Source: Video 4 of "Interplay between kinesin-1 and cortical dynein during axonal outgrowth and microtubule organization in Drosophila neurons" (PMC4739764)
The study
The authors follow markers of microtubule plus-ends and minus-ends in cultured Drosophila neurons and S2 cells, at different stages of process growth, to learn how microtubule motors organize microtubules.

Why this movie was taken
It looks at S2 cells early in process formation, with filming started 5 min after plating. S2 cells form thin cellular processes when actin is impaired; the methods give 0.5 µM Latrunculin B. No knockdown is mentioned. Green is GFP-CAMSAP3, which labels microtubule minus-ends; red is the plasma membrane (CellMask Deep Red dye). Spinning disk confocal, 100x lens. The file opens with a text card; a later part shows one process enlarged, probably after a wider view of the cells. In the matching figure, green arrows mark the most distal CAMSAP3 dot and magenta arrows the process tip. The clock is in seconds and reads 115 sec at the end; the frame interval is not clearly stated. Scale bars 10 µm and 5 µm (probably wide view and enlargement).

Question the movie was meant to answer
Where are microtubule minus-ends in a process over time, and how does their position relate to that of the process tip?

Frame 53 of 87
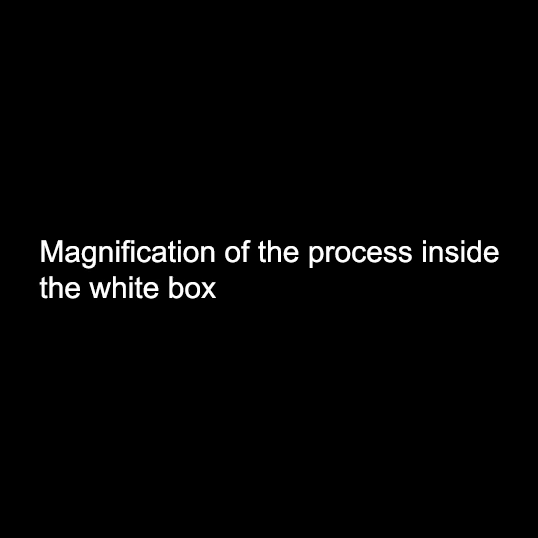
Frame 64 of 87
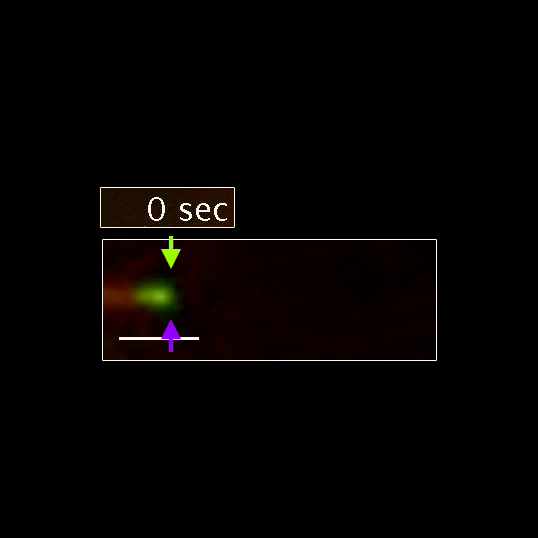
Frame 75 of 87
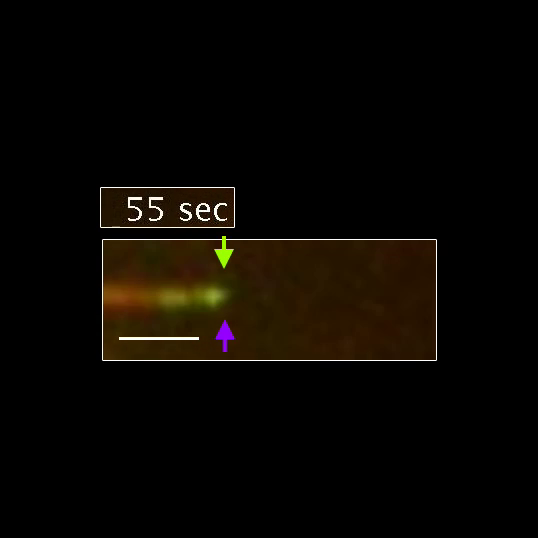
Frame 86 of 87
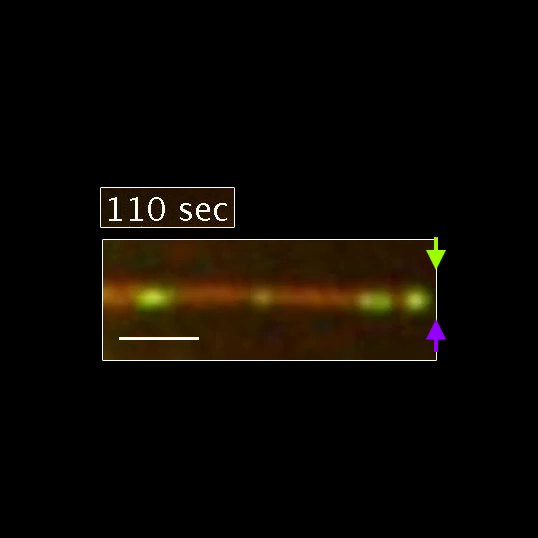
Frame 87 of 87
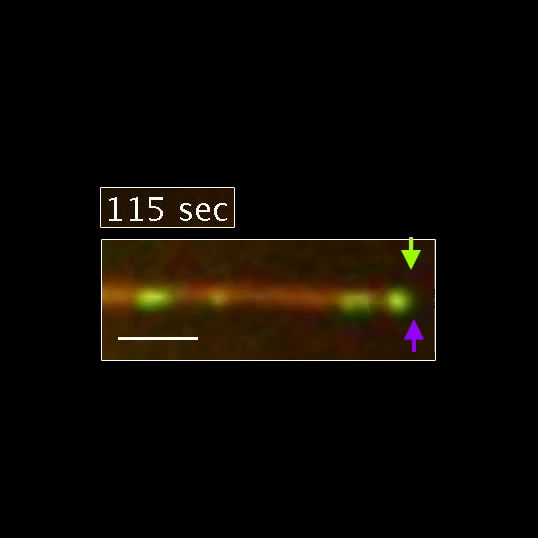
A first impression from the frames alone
A dim membrane sleeve keeps its length after the minus-end withdraws. Frames: after advancing together, the dot falls about 0.7 to 1.1 µm behind the tip while a faint membrane sleeve stays out for about 20 sec, until a dot returns. The sleeve is dimmer than the shaft. Established knowledge: a bare membrane tube under tension tends to retract without a pulling or pushing load, and a narrower tube carries less dye. Inference: either substrate adhesion or slow membrane flow holds an empty tube, or a hidden microtubule, for example a plus-end, props it up. The dimness slightly favours an empty tube. The notes record similar bare sleeves in two other processes. The tip could thus act as a ratchet that keeps length between pushes.

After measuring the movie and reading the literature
Cell process stays extended after microtubule end retreats
In one insect cell, the membrane tip moved by less than 0.2 µm in all 4 cases where the leading microtubule end jumped back by 0.5 µm or more; the source paper already reports and plots this behaviour, and what holds the membrane out is untested.

The cause of this effect cannot be tested here: the movie has no tubulin, plus-end or adhesion channel, and the other opened movies lack a membrane dye or are sampled every 5 min.

What is seen is solid. Thin S2 processes are pushed by microtubules with minus-ends leading. In the boxed process the CAMSAP3 dot backs away, leaving a 0.9-1.5 µm dot-to-tip gap for 25-45 s, while the membrane edge stays within 0.14-0.20 µm. Counting every dot back-step in three processes with bright tip dots, the tip moved less than 0.2 µm in 4 of 4 large back-steps, one of them with a marginal gap. All come from one cell.

There are limits. The boxed tip lost 0.30-0.43 µm in the 10 s up to the start of the gap, so length was not perfectly kept. After small back-steps the tip receded at least 0.2 µm in 6 of 8. On two less reliable lines bare tips moved by 0.27-0.53 µm.

The first reader took the sleeve's dimness as a hint of an empty tube. The measurements are mixed. In the boxed process the distal stretch was dim before withdrawal (minimum 0.55-0.65 of shaft) and slightly dimmer during it (0.50-0.58), and dots on either side would inflate the earlier values. In the downward process the bare stretch was dim at 20-30 s (0.58-0.75) but near shaft level later (0.84-1.08). Dye brightness therefore does not tell an empty tube from a filled one.

I lean towards other microtubules holding the process out, since the paper describes mixed-polarity arrays, with adhesion of an empty tube close behind. Slow membrane flow alone is less likely, because tips can recede 0.2-0.4 µm in 5 s, though such shifts might be small movements of the whole process. A ratchet is not shown.

The source paper already has the finding. It says the marker often retracts from the tip and that this always coincides with a pause, shows this event in Fig 1C and plots a flat membrane line in Fig 1D. It also reports minus-ends leaving tips without substantial shortening in Fig 3. Fig 1-figure supplement 1 only validates the marker. The plotted time and depth differ from the movie, and the enlargement's scale bar disagrees with the wide view. What remains is a small count from one cell.

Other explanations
1. Empty tube held by adhesion (about 35%). FOR: held tip, dim stretch in the boxed process and early in the bottom one. AGAINST: the boxed stretch was nearly as dim before withdrawal (0.55-0.65 against 0.50-0.58), and the bottom one is not consistently dim. Not excluded; no adhesion test available.

2. Slow membrane relaxation alone (about 10%). FOR: the boxed tip does lose 0.30-0.43 µm around withdrawal. AGAINST: tips receded 0.2-0.4 µm within 5 s in 6 of 8 small back-steps, yet the boxed tip then held for 20 s. Weak, because those shifts are under 0.45 µm and could be small movements of the whole process.

3. Dot lost or fading rather than sliding (about 10%, overlaps with 1 and the best guess). FOR: two dots become one brighter dot at 25 s, so dot identity is uncertain. AGAINST: a pair in the bottom process shuttles with nearly fixed spacing.

4. Channel lag, scaling or compression artefact (about 3%). AGAINST: gap in 5 consecutive samples and two renderings; a lag under 5 s cannot leave a 20 s stationary gap. Brightness scaling does change in the enlargement, so ratios come from single wide-view frames.

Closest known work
PMC4739764 (source, opened): same event in the same process, reported and plotted. What is left as new is only the count of large against small back-steps and the dye ratios, from one cell. PMC7021487 (opened, passages): repeats that microtubules push the membrane at growing tips; nothing found there on tips after withdrawal. PMC4639704 (opened, passages): model of motor-driven bundles under load, citing axon retraction when microtubules are depleted; does not address one microtubule backing off in the passages read. PMC4934920 and PMC4557341: title/abstract only. Ten searches found no paper on bare-stretch lifetime.

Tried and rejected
Corrected from my first version: I had said the boxed stretch was equally dim before and during the gap and that the bottom stretch is not dim. Like-for-like values show the boxed one slightly dimmer in the gap, and the bottom one dim at 20-30 s. I also dropped the claim that membrane 'collapses to a floor', which rests on shifts under 0.45 µm. Sorting back-steps by a 0.6 µm gap was rejected as partly circular. Lines 'right', 'left' and 'topleft2' were unusable; lowright, midleft, topmid2 and lowleft have weak dots or neighbouring processes and are not counted. The printed output of a check was cut off, so its 70% threshold and part of its 50% results were not seen. Video 10 was not counted: no membrane dye and the distal process is hardly visible at 8 min.

